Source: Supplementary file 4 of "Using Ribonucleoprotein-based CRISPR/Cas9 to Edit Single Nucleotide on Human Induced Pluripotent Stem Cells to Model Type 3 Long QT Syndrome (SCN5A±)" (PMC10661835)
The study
A protocol paper. The authors deliver Cas9 protein, guide RNA and a single-stranded DNA template by electroporation into healthy-control human induced pluripotent stem cells, to introduce one heterozygous nucleotide change (SCN5A c.1231G>A, in the cardiac sodium channel gene). They then differentiate the cells into cardiomyocytes with a commercial media kit and record them on multi-electrode arrays.

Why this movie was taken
The file has no descriptive caption and the text does not cite it. It is most likely a live view of a culture after cardiac differentiation, one of two similar movie files. Whether these cells are the unedited control or an edited clone, and the day of differentiation, are not stated. A single panel, apparently transmitted light (phase-contrast-like), with no fluorescent marker. No clock, scale bar or label is visible in the two frames checked; frame interval and magnification are not given.
Question the movie was meant to answer (inferred): what, if any, movement does the differentiated culture show, where in the field, and with what timing?

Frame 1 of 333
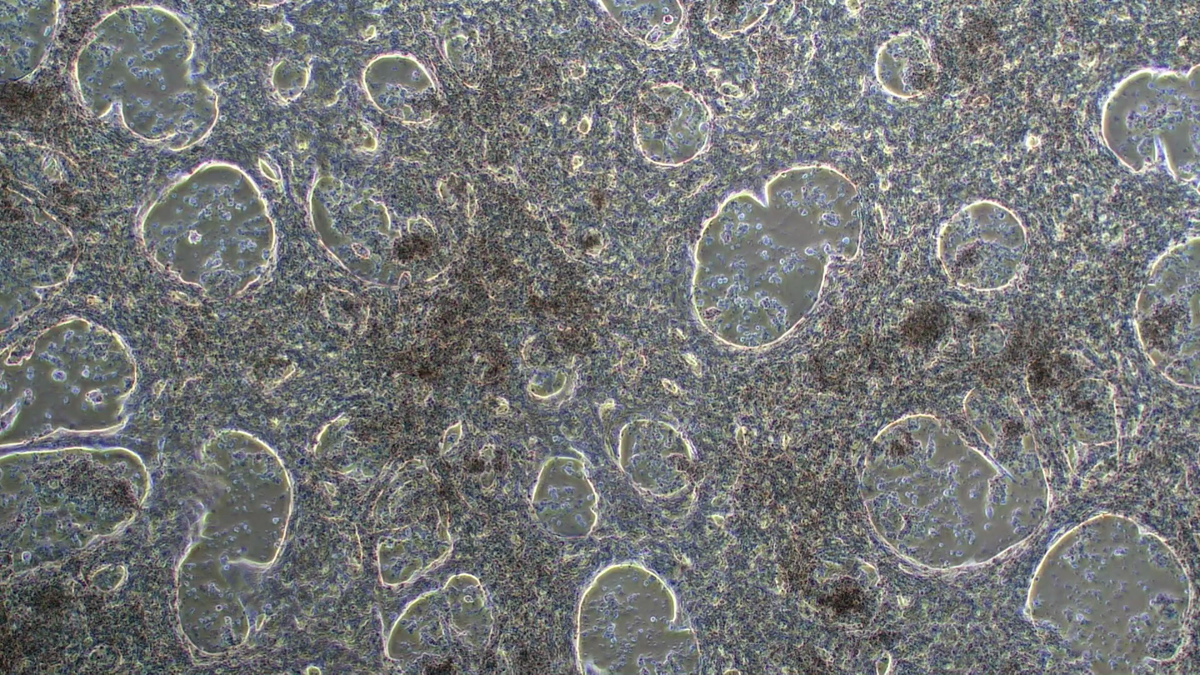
These human iPSC-derived cells have probably been differentiated into a cardiac sheet, in which cardiomyocytes normally beat without nerves. In such immature cells, spontaneous depolarisation, helped by calcium cycling and pacemaker currents, triggers an action potential. Nav1.5, the sodium channel encoded by SCN5A, drives its fast upstroke; calcium then enters through L-type channels, releases more from the sarcoplasmic reticulum, and lets myosin pull on actin. Gap junctions pass the depolarisation between neighbours, so a well-coupled sheet contracts almost together. The movie can test whether this culture moves, where, and how regularly; it cannot report sodium current or repolarisation, the process prolonged in type 3 long QT syndrome.

The cells have packed into a nearly continuous, multilayered sheet, with dark patches where they probably pile up thickest. Rounded openings interrupt it, their smooth, bright rims suggesting a thick edge under tension, as if the sheet has pulled back from its substrate. Cell loss during differentiation could also have opened them. Scattered small cells or remnants, and some denser clusters, remain inside. Without a marker, cardiomyocytes cannot be told from stromal cells, and one still frame cannot show beating. The free rims and the material inside the openings should reveal any contraction most clearly.

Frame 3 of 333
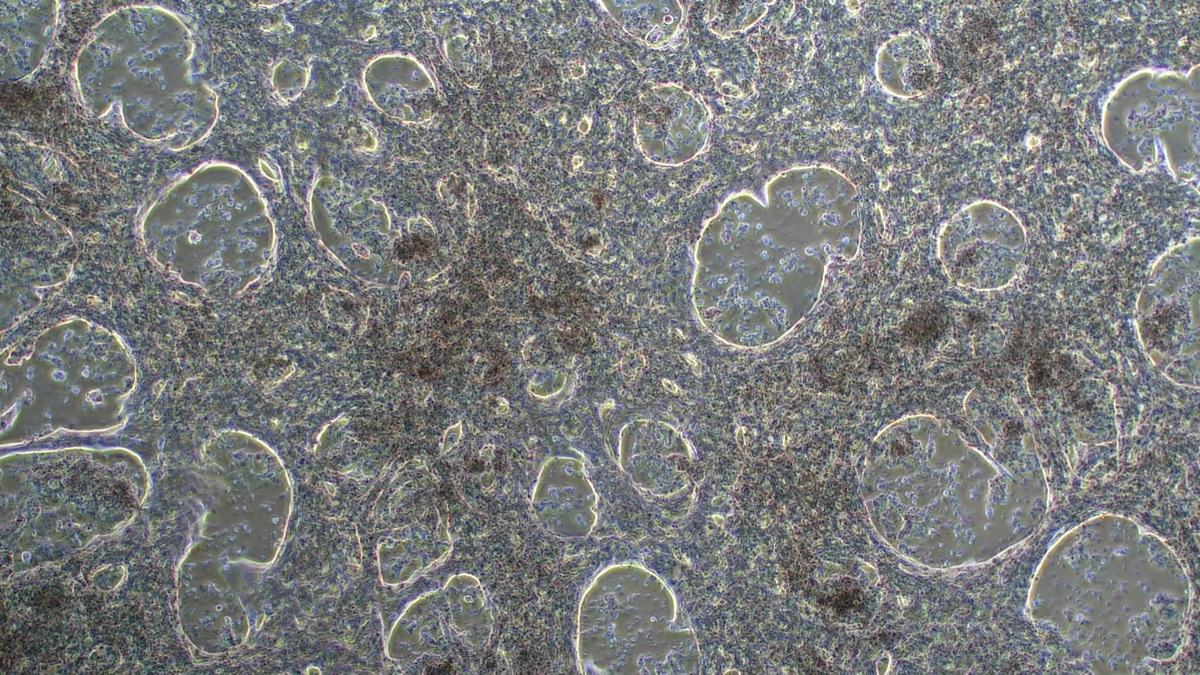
The sheet holds still over these first frames: the rims of the openings, the notches that indent the largest ones, and the scattered cells or remnants inside all keep their shapes and positions. If these are beating cardiomyocytes, they could be between beats. In that phase, calcium has been pumped back into the sarcoplasmic reticulum and out of the cell, leaving myosin largely detached from actin, while the membrane drifts slowly back toward threshold. They could equally be holding a contraction, with calcium still high and myosin engaged. A sheet that does not contract, or one that contracts too weakly to move its edge, would also look the same over so short a stretch, so this stillness says nothing yet about rhythm or sodium channel function. It does give a starting outline: any later shift of the rims that returns to this position would point to a contraction and relaxation cycle rather than slow remodelling of the sheet.

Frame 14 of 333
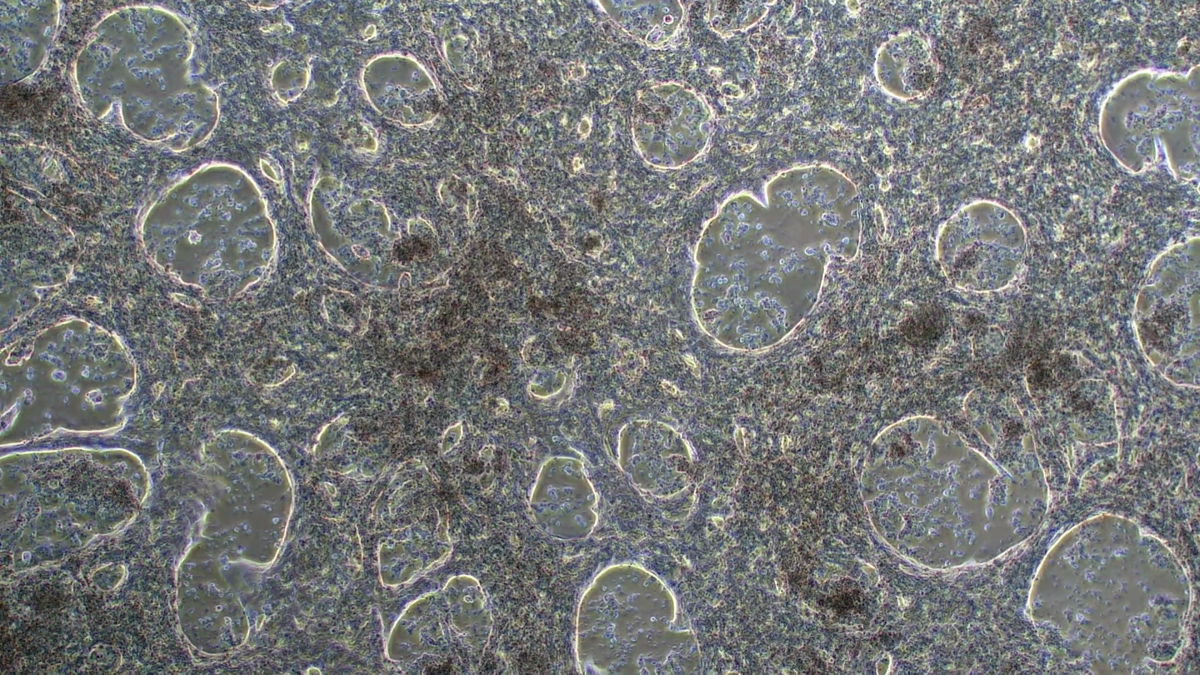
The sheet stays still for most of this interval, then makes a small, abrupt movement over about three frames at the end, probably a contraction. Openings across much of the sheet widen: the lower rim of the large notched opening draws back by about 2% of the opening's height, and the small round opening beside it becomes about 5% wider as both its sides pull outward. Tissue above the thick central patch moves toward it. Cells shortening between the openings would do this, pulling the free edges apart while bunching the tissue between them.

The change comes suddenly after a still period, which fits a triggered calcium release better than crawling or slow edge retraction. Rims far apart move almost together, so the cells are probably coupled through gap junctions and adhesions, although some rims may be dragged passively. Opposite rims move in opposite directions, so a stage shift cannot explain it.

The opposite phase is also possible: cells aligned around the openings would let them widen on relaxing. Rims returning to their earlier outline would confirm a beat.

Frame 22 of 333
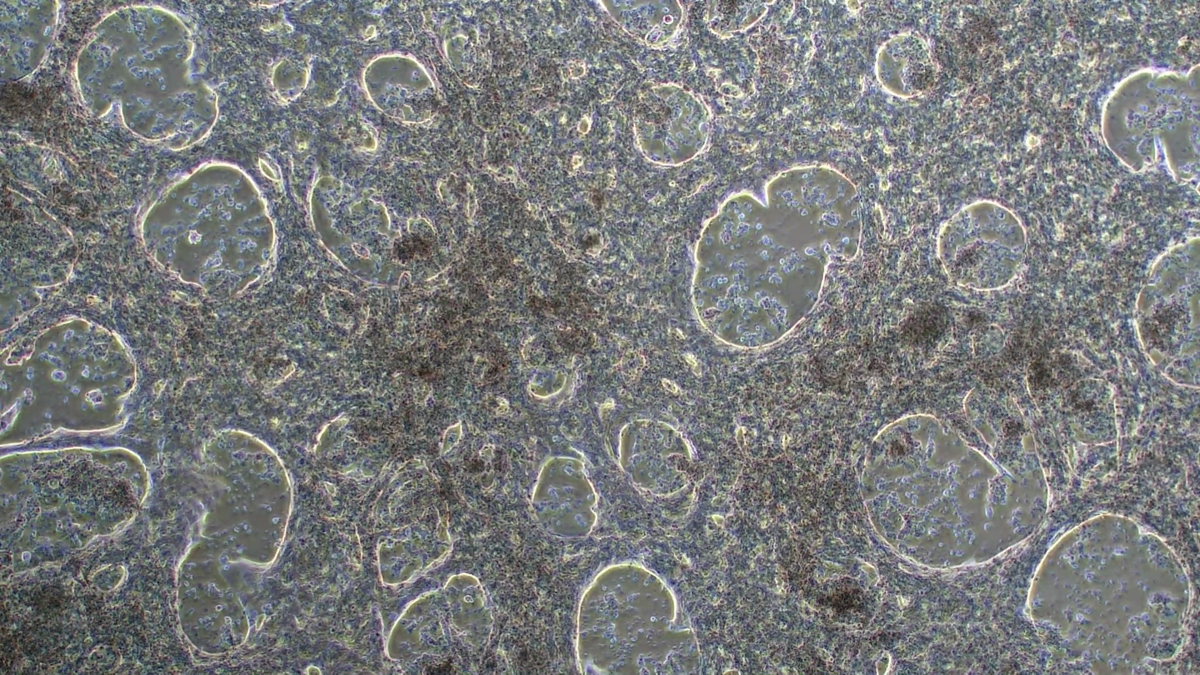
The sheet reverses its movement and returns to its starting outline, completing a cycle. Its cells hold the displaced state for only about seven frames, until about frame 19; then the openings narrow within about two frames. The lower rim of the notched opening and both sides of the small round one return fully, and the tissue above the thick central patch eases away. This complete return, with every notch preserved, supports a beat and argues against a lasting stage shift or slow retraction.

If the widening was shortening, this is relaxation: repolarisation closes L-type channels, SERCA and sodium-calcium exchange clear calcium, myosin detaches, and stretched matrix and neighbours recoil. The return is about as fast as the outward step, though, whereas calcium clearance is usually slower than its triggered release. That leaves open the reverse reading, in which cells around the openings are now the ones contracting. One cycle gives no rhythm; without a frame interval, its duration cannot indicate a long-QT effect.

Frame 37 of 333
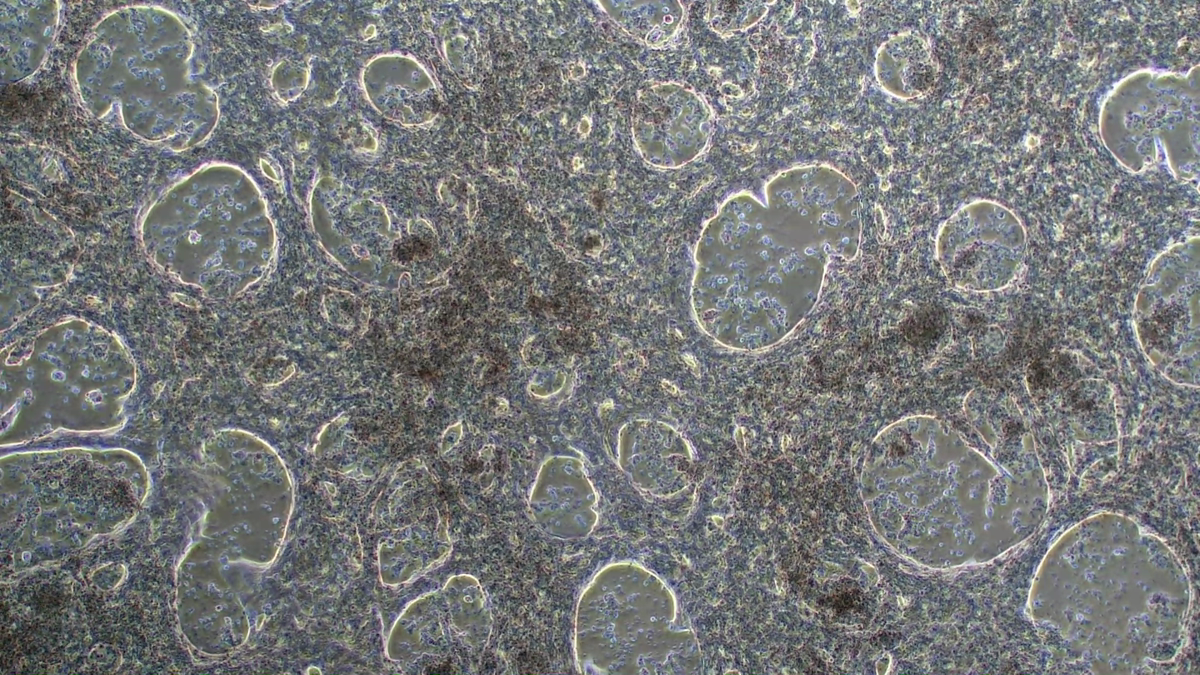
The sheet rests through most of this interval, then appears to contract again near the end. Its rims hold their relaxed outline until, abruptly, several openings to the right of the thick central patch shift or widen by a tiny amount, mainly on the side facing that patch, which again looks denser. Openings along the left margin barely move, so a simple stage shift does not explain it well.

A second sudden pull after a quiet period strengthens the reading of spontaneous beating. The two onsets lie roughly twenty frames apart, a first hint of cycle length, though two events cannot establish regularity. During the pause, pacemaker currents and calcium leak from the sarcoplasmic reticulum probably carried some cells back to threshold, and coupling spread the action potential.

The patch may be where shortening cells are most numerous, dragging more passive tissue toward them; it need not be the pacemaker, because force and electrical origin can differ. Relaxation has not yet followed.

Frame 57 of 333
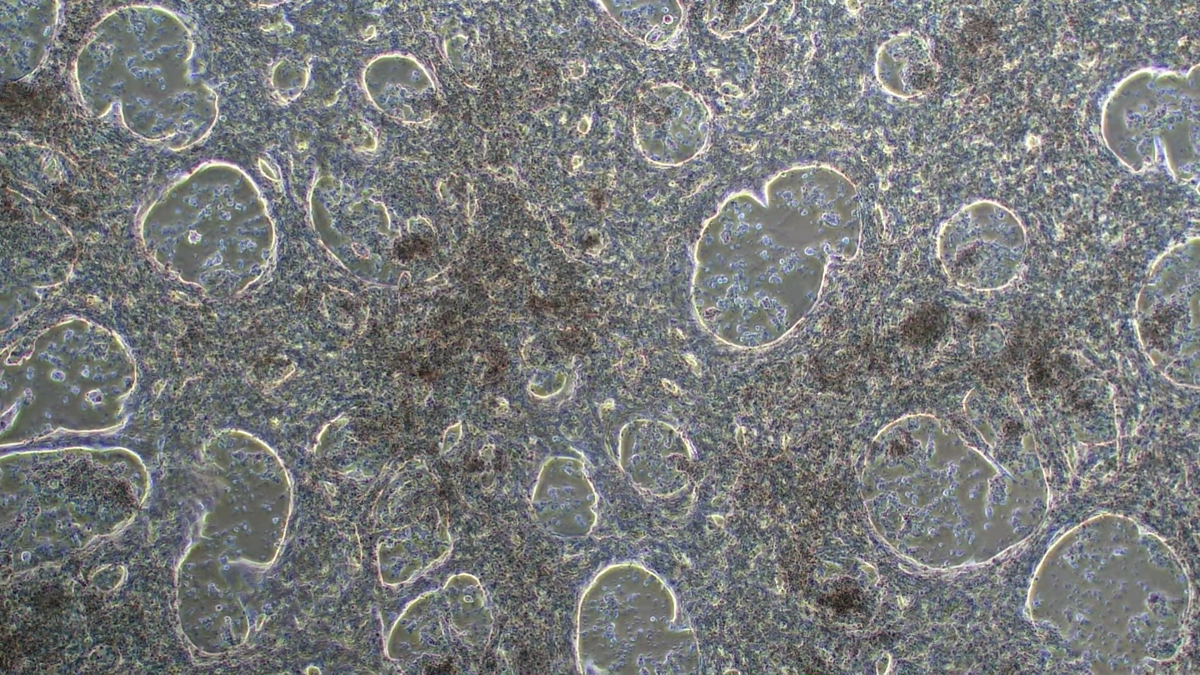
The sheet ends its second displacement. It holds the widened state for about twenty frames, far longer than the seven of the first cycle, and then lets go within about two frames, near frame 55. The openings narrow fully back to their earlier outline: left rims to the right of the thick central patch move into the openings, and the lower rim of the notched opening rises again. The opening at the left margin barely moves, and opposite rims move in opposite directions, so this is not a stage shift.

If the widening is shortening, falling cytosolic calcium is now releasing myosin from actin, while stretched matrix and passive neighbours restore their length. The second full return makes this a reversible, repeated movement with the same pattern of displacement each time, and the preserved notches again argue against remodelling.

The two displaced phases differ almost threefold in length. Either the contracted state varies greatly from beat to beat, or the widened state is really the pause between beats, which would vary more easily. The movie has not yet shown which.

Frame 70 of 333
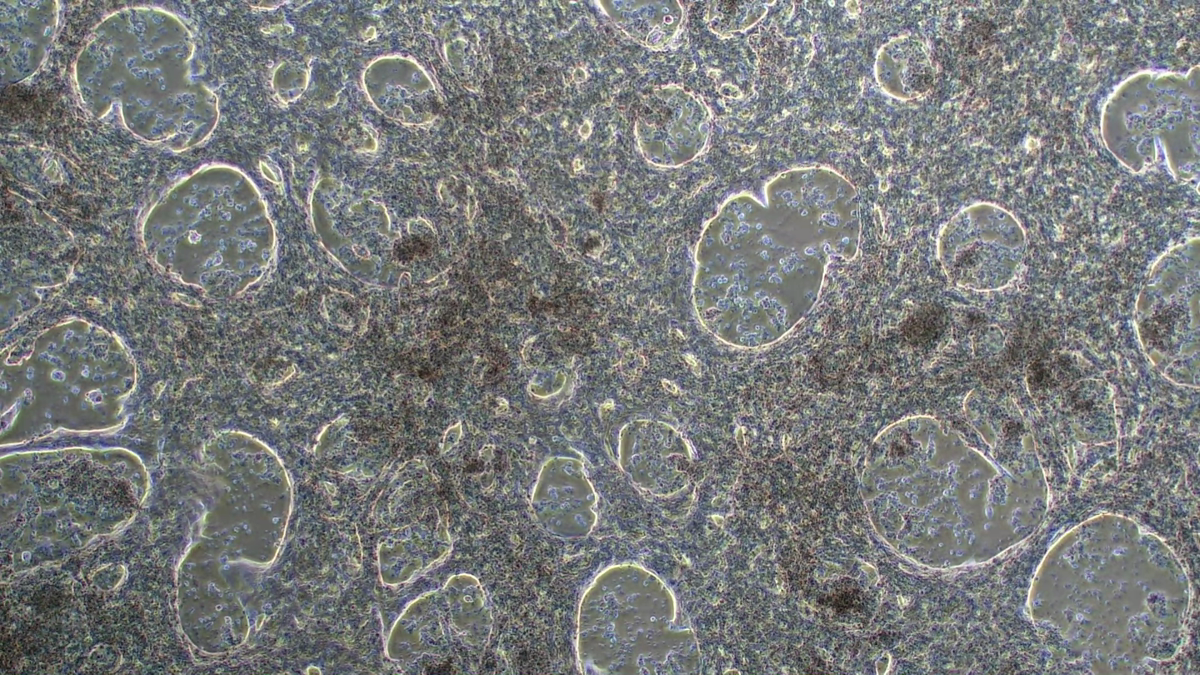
The sheet rests in its narrow-opening state through almost all of this interval, then begins a third widening over the last two frames. Tissue above the thick central patch, including small bright structures and dense spots, moves toward the patch first, while many rims to the right of and below it have hardly started. The cells therefore do not move all at once: tissue above and to the left of the patch leads. Such an ordered pull does not fit a stage shift.

If this is shortening, a new action potential has probably just opened L-type channels, and calcium released from the sarcoplasmic reticulum is engaging myosin, first where tissue is excited or strongest. If it is relaxation, these cells let go first.

The widenings now fall near frames 13, 35 and 70. The gaps of roughly 22 and 36 frames are unequal, because the second widened state was held much longer than the first. Narrow-opening phases were similar, about 15 and 16 frames. Two complete cycles cannot show whether this pattern persists.

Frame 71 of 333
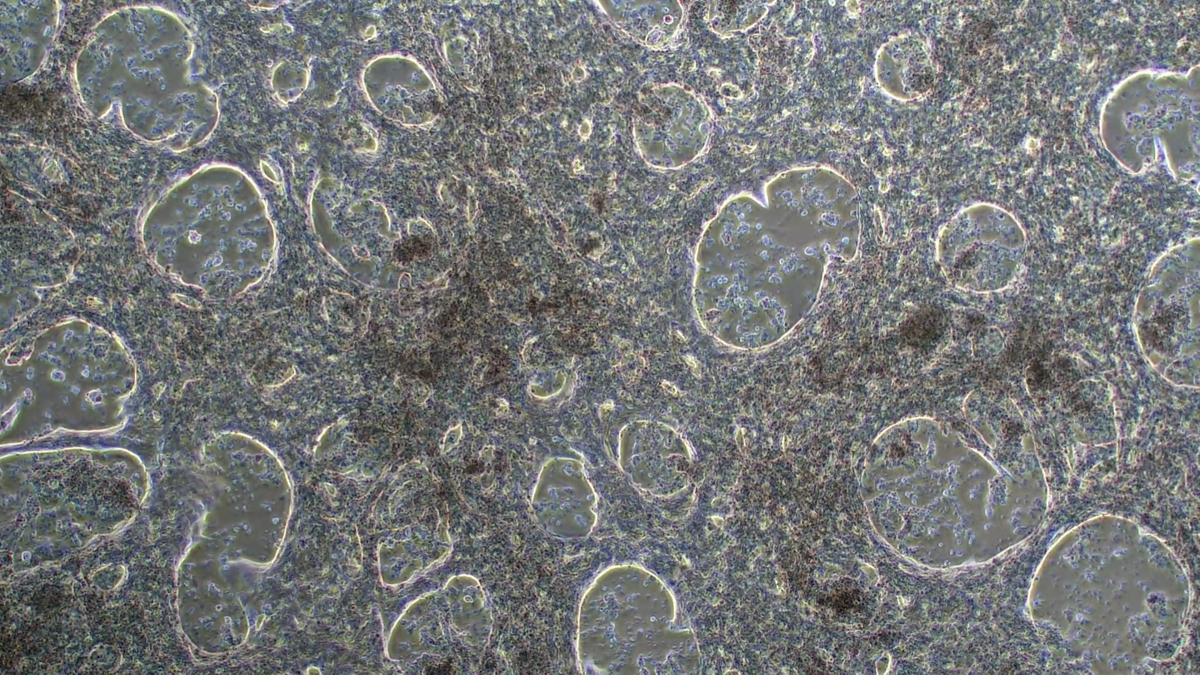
The third widening continues and spreads. In this single frame the sheet covers about a third of its whole displacement: the tissue above the thick patch has already moved, and rims farther right and lower, including those of the large notched opening, are now catching up. The cells are caught in mid-movement, not at a peak.

If this is shortening, cytosolic calcium is rising or still high and myosin is cycling on actin, with later regions either excited slightly after the first or dragged by them. In paced human iPSC-cardiomyocyte sheets, excitation travels at about 0.2 m/s (PMC7511828), but without a scale or frame interval this delay cannot be turned into a conduction speed. If the widening is relaxation instead, the delay would mean that neighbouring regions let go at different moments. The direction matches the two earlier widenings, so this is the same movement repeated.

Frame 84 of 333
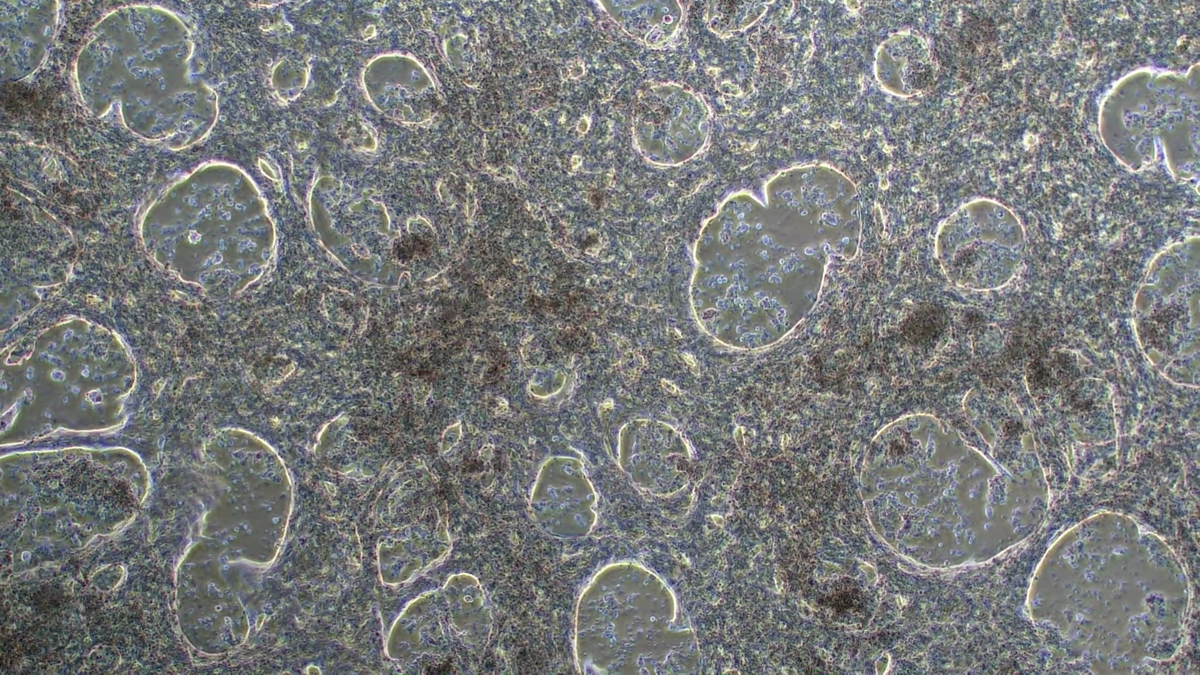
The sheet finishes its third widening within two frames, holds it until frame 83, and then snaps back: at the last frame it is already well into narrowing. The lower rim of the large notched opening moves up into the opening, the left rims of the openings to the right of the patch move inward, and tissue above the patch eases away from it. This is the return that the third movement needed, so it counts as a complete cycle.

The displaced state lasted about 13 frames, between the 7 and 20 of the earlier cycles. If it is the contracted state, calcium stayed high for very different times from beat to beat before clearance let myosin detach. If the widened state is the relaxed one, the varying length is simply the wait for the next depolarisation, and the cells have just been triggered again. The abrupt start of the return, with no gradual beginning, fits that second reading slightly better, whereas bunching of the tissue between widened openings fits the first.

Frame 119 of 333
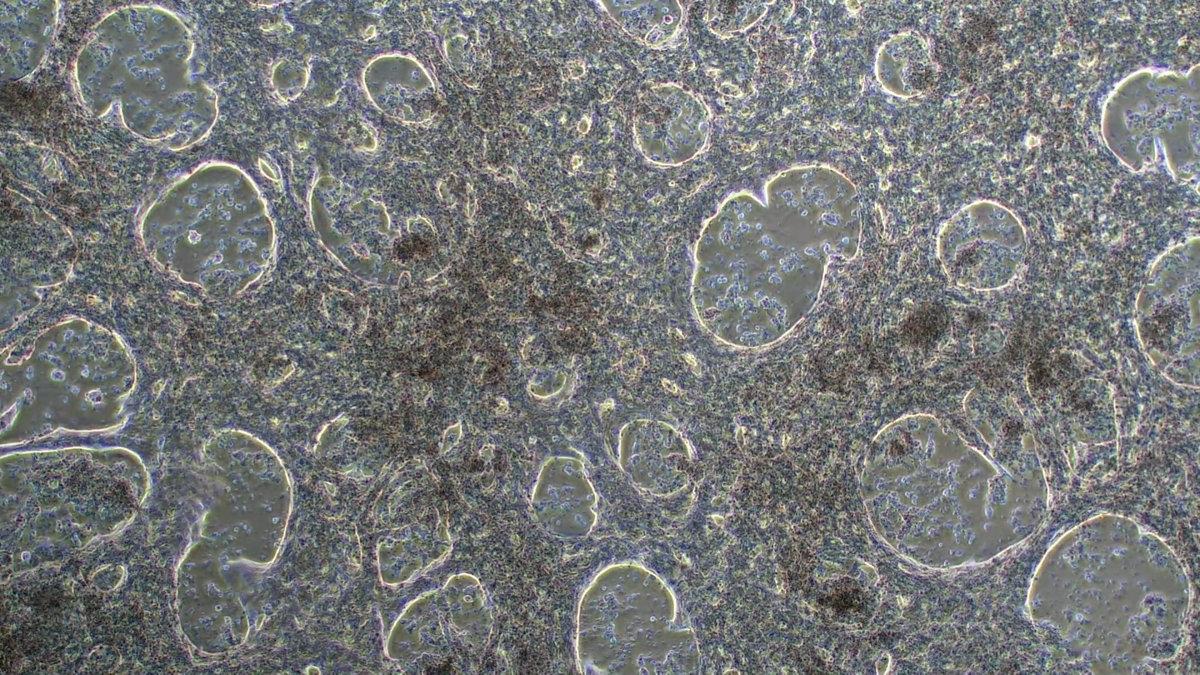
The sheet completes the return begun at frame 84 and goes through another full cycle. By frame 86 the openings have narrowed to their starting outline and stay so until about frame 99, when they widen again within a few frames. They remain wide through frame 116 and narrow abruptly at 117. The left rims of openings near the right margin and the lower rim of the notched opening repeat their earlier steps almost exactly, while the opening at the left margin barely moves. The same coupled cells therefore probably drive each cycle.

The narrow-opening phase has lasted about 15, 16 and 16 frames, whereas the widened one has lasted 7, 20, 13 and 17. In cardiomyocytes the contracted state is usually the stereotyped part of the cycle, set by the action potential and calcium transient, and the pause is the variable part. By timing, then, the cells probably shorten while the openings are narrow; by geometry, tissue compacts while they are wide. The movie does not settle which, so neither phase is evidence of prolonged repolarisation.

